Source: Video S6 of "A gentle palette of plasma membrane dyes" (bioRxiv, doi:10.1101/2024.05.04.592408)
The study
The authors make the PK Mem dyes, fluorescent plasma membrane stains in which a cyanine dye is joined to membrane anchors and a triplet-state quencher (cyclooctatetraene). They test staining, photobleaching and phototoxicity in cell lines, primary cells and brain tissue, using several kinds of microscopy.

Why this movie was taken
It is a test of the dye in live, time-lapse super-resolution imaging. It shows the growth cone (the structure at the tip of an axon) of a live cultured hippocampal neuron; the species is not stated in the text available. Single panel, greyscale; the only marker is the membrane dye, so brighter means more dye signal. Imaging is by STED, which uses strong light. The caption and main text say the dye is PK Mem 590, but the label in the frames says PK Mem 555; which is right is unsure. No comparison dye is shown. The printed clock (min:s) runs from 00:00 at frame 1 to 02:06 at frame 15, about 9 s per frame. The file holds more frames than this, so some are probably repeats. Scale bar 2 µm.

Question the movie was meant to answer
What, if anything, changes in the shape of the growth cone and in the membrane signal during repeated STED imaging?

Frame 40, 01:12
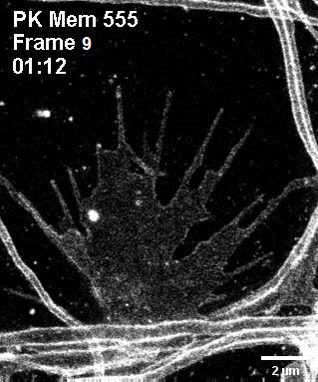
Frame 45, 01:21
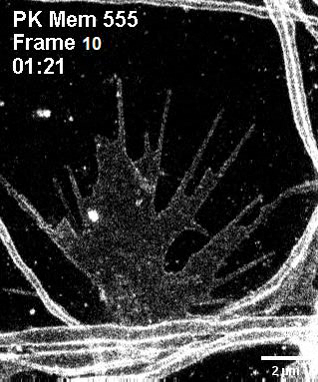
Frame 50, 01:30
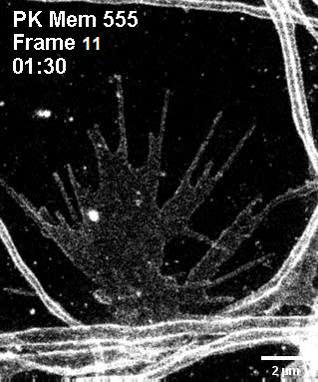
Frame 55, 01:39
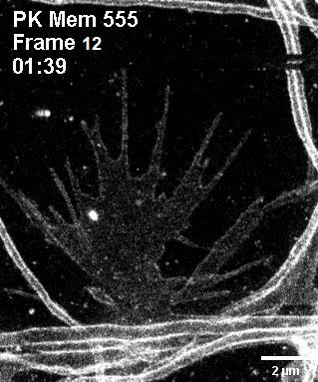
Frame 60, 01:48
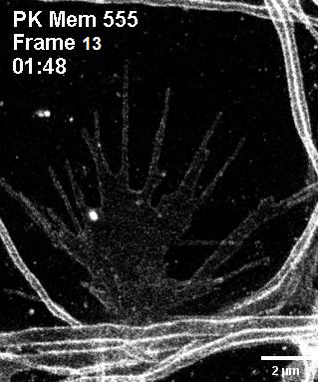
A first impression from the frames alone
The sheet withdraws by nearly 3 µm while the filopodia it connected stay extended. Seen: from 01:12 to 02:06 the front margin falls back about 2.5-3 µm, while the leading tip goes on advancing until about 01:48 and ends ahead of its 01:12 position. Most neighbouring tips lose only tenths of a µm. The exposed shafts still show paired walls. Known: branched-actin sheet and bundled filopodia use partly different assembly machinery, and both are subject to retrograde flow. Inference: sheet assembly was lost selectively while tip assembly or shaft adhesion continued. This could be a natural cycle or a sign that the sheet is the more light-sensitive part.

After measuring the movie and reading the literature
Growth-cone sheet pulls back while its filopodia stay
In one living neuron's growth cone, the front of the flat membrane sheet pushed forward about 2 µm and then fell back about 3 µm in under a minute, while two of five tracked front filopodia grew and three shortened by at most 0.4 µm; sheet retreat with lasting filopodia is already described in the literature.

What cannot be answered comes first. This is one growth cone with a membrane dye only. No actin, adhesion or flow marker, low-light control, second cone or later recovery is available, so the cause of the event is untested.

What is seen is clear. A growth cone is a flat sheet over branched actin with stiff filopodia projecting from it, and here the two parts move separately. From 01:12 to 02:06 the front of the sheet falls back 2.95-3.03 µm, at each of three thresholds. None of five tracked tips follows it: two lengthen by 0.7 and 0.9 µm and three shorten by 0.3-0.4 µm. The field is stable to about a pixel. Both gaps tested empty almost to background (1.8 against 1.0) while the remaining sheet reads about 21, so bleaching does not explain it. A sheet lifted out of the single plane is unlikely, as its rim moves back step by step and the shafts stay sharp.

The first reader missed the earlier half of the film. The same front had first advanced by about 2 µm, and a left cleft filled before reopening. That favours ordinary local protrusion and retraction. Published control DRG cones cycle in about 86 s with flow of 0.08 µm/s; the mean retreat here is 0.055 µm/s. Stalled edge assembly with continuing flow would suffice, but that is inference.

The evidence against this reading matters. Around the cone, full advance and retreat appears in only 3 of 13 directions, and on the right the sheet was lost from about 01:03 and had not returned by the end in 3 of 3 directions. The front finishes behind its starting place. The start of a collapse, spontaneous or caused by light, therefore remains a serious rival (about 40% against 55%). Against injury, the front spread during the first 72 s of the same exposure, two tips kept advancing, and no blebs were seen. The other neuron movies opened show no comparable cone.

The preprint does not discuss the retreat. Its Fig. 6A appears to end at the movie's 01:30, before most of the front retreat, and its frame numbers do not match the movie's. Fig. 5 shows other STED samples.

The behaviour is known: in collapsing NG108-15 cones, actin bundles in filopodia persist though the surrounding lamellipodium retracts, and inhibiting Arp2/3 in DRG cones retracts sheets while filopodia lengthen. The event is real and well resolved, but ordinary in kind. Its use is a caution: this film alone cannot show that the STED recording left the cone undisturbed to the end.

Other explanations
1. Start of a growth-cone collapse or pull retraction, spontaneous or through light, about 40%. For: unrecovered sheet loss on the right beginning about 01:03, then loss at the front; area down by 31% or more; front ends behind its start; accumulated STED dose (general settings: 775 nm depletion, 10 µs dwell, lines scanned 25 times). All collapses in PMC3705140 begin with sheet degradation, and in its type I filopodia persist. Against: no blebbing or neurite withdrawal seen in 126 s, 2 of 5 tips advance during the retreat, and the front spread during the first 72 s of the same exposure. Spontaneous and light-caused forms cannot be separated.
2. Sheet only lifted out of focus, about 4%. For: one optical plane. Against: 2 of 2 gaps drop nearly to background, the bright rim moves back stepwise, shafts keep paired walls in focus, the remaining sheet stays similarly grainy (0.40-0.49 in 01:12-02:06).
3. Bleaching, display scaling or drift, about 1%. Against: end distance independent of threshold, remaining sheet about 11 times brighter than the gaps, drift about a pixel or less. Scaling does vary between frames, so absolute intensities are not used.

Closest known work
Nearest, PMC3705140 (opened, passages read): collapse of NG108-15 growth cones by confocal time-lapse. It states that actin bundles within filopodia persist even though the surrounding lamellipodium retracts, giving a spiky cone, and that every collapse begins with lamellipodium degradation. Same: order and shape. Differs: neuroblastoma line, actin and microtubule labels, full collapse over minutes, no tip advance during sheet loss in the passages read (new small filopodia are reported in its type II). 
PMC4713067 (opened): DRG lamellipodia cycle every 86.5 s, reach 1.48 µm, flow 0.08 µm/s; Arp2/3 inhibition makes sheets retract and filopodia lengthen by 60-80%. Same: sheet and filopodia go opposite ways. Differs: DRG neurons; the lengthening is under drug.
PMC4167701 (opened): sheet cycles along filopodial shaft adhesions in fibroblasts.
PMC8114953 (opened): phototoxicity review; in STED, calcium signs of damage depended on wavelength and dwell time. No returned passage describes sheet-selective retreat.
What is left as new: only that it is seen once, by a membrane dye in live STED, with paired filopodial walls resolved and 2 of 5 tips advancing. PMC5626553, PMC3281045 and PMC9538341 were seen only as search results.

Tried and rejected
A one-cycle reading for the whole cone, held at 70% in my first draft, was narrowed to the front and lowered after the sector test found it in 3 of 13 rays and unrecovered loss on the right. The fast final retreat is weaker at the highest threshold. A first gap zone read 13.9 at the end because it included debris at (138, 203); replaced by clean lanes. Sheet area without a box ran into the right-hand filopodia and the clipping edge. Bleaching kinetics were dropped because brightness is rescaled between frames. S2 and S7 could not serve as controls.

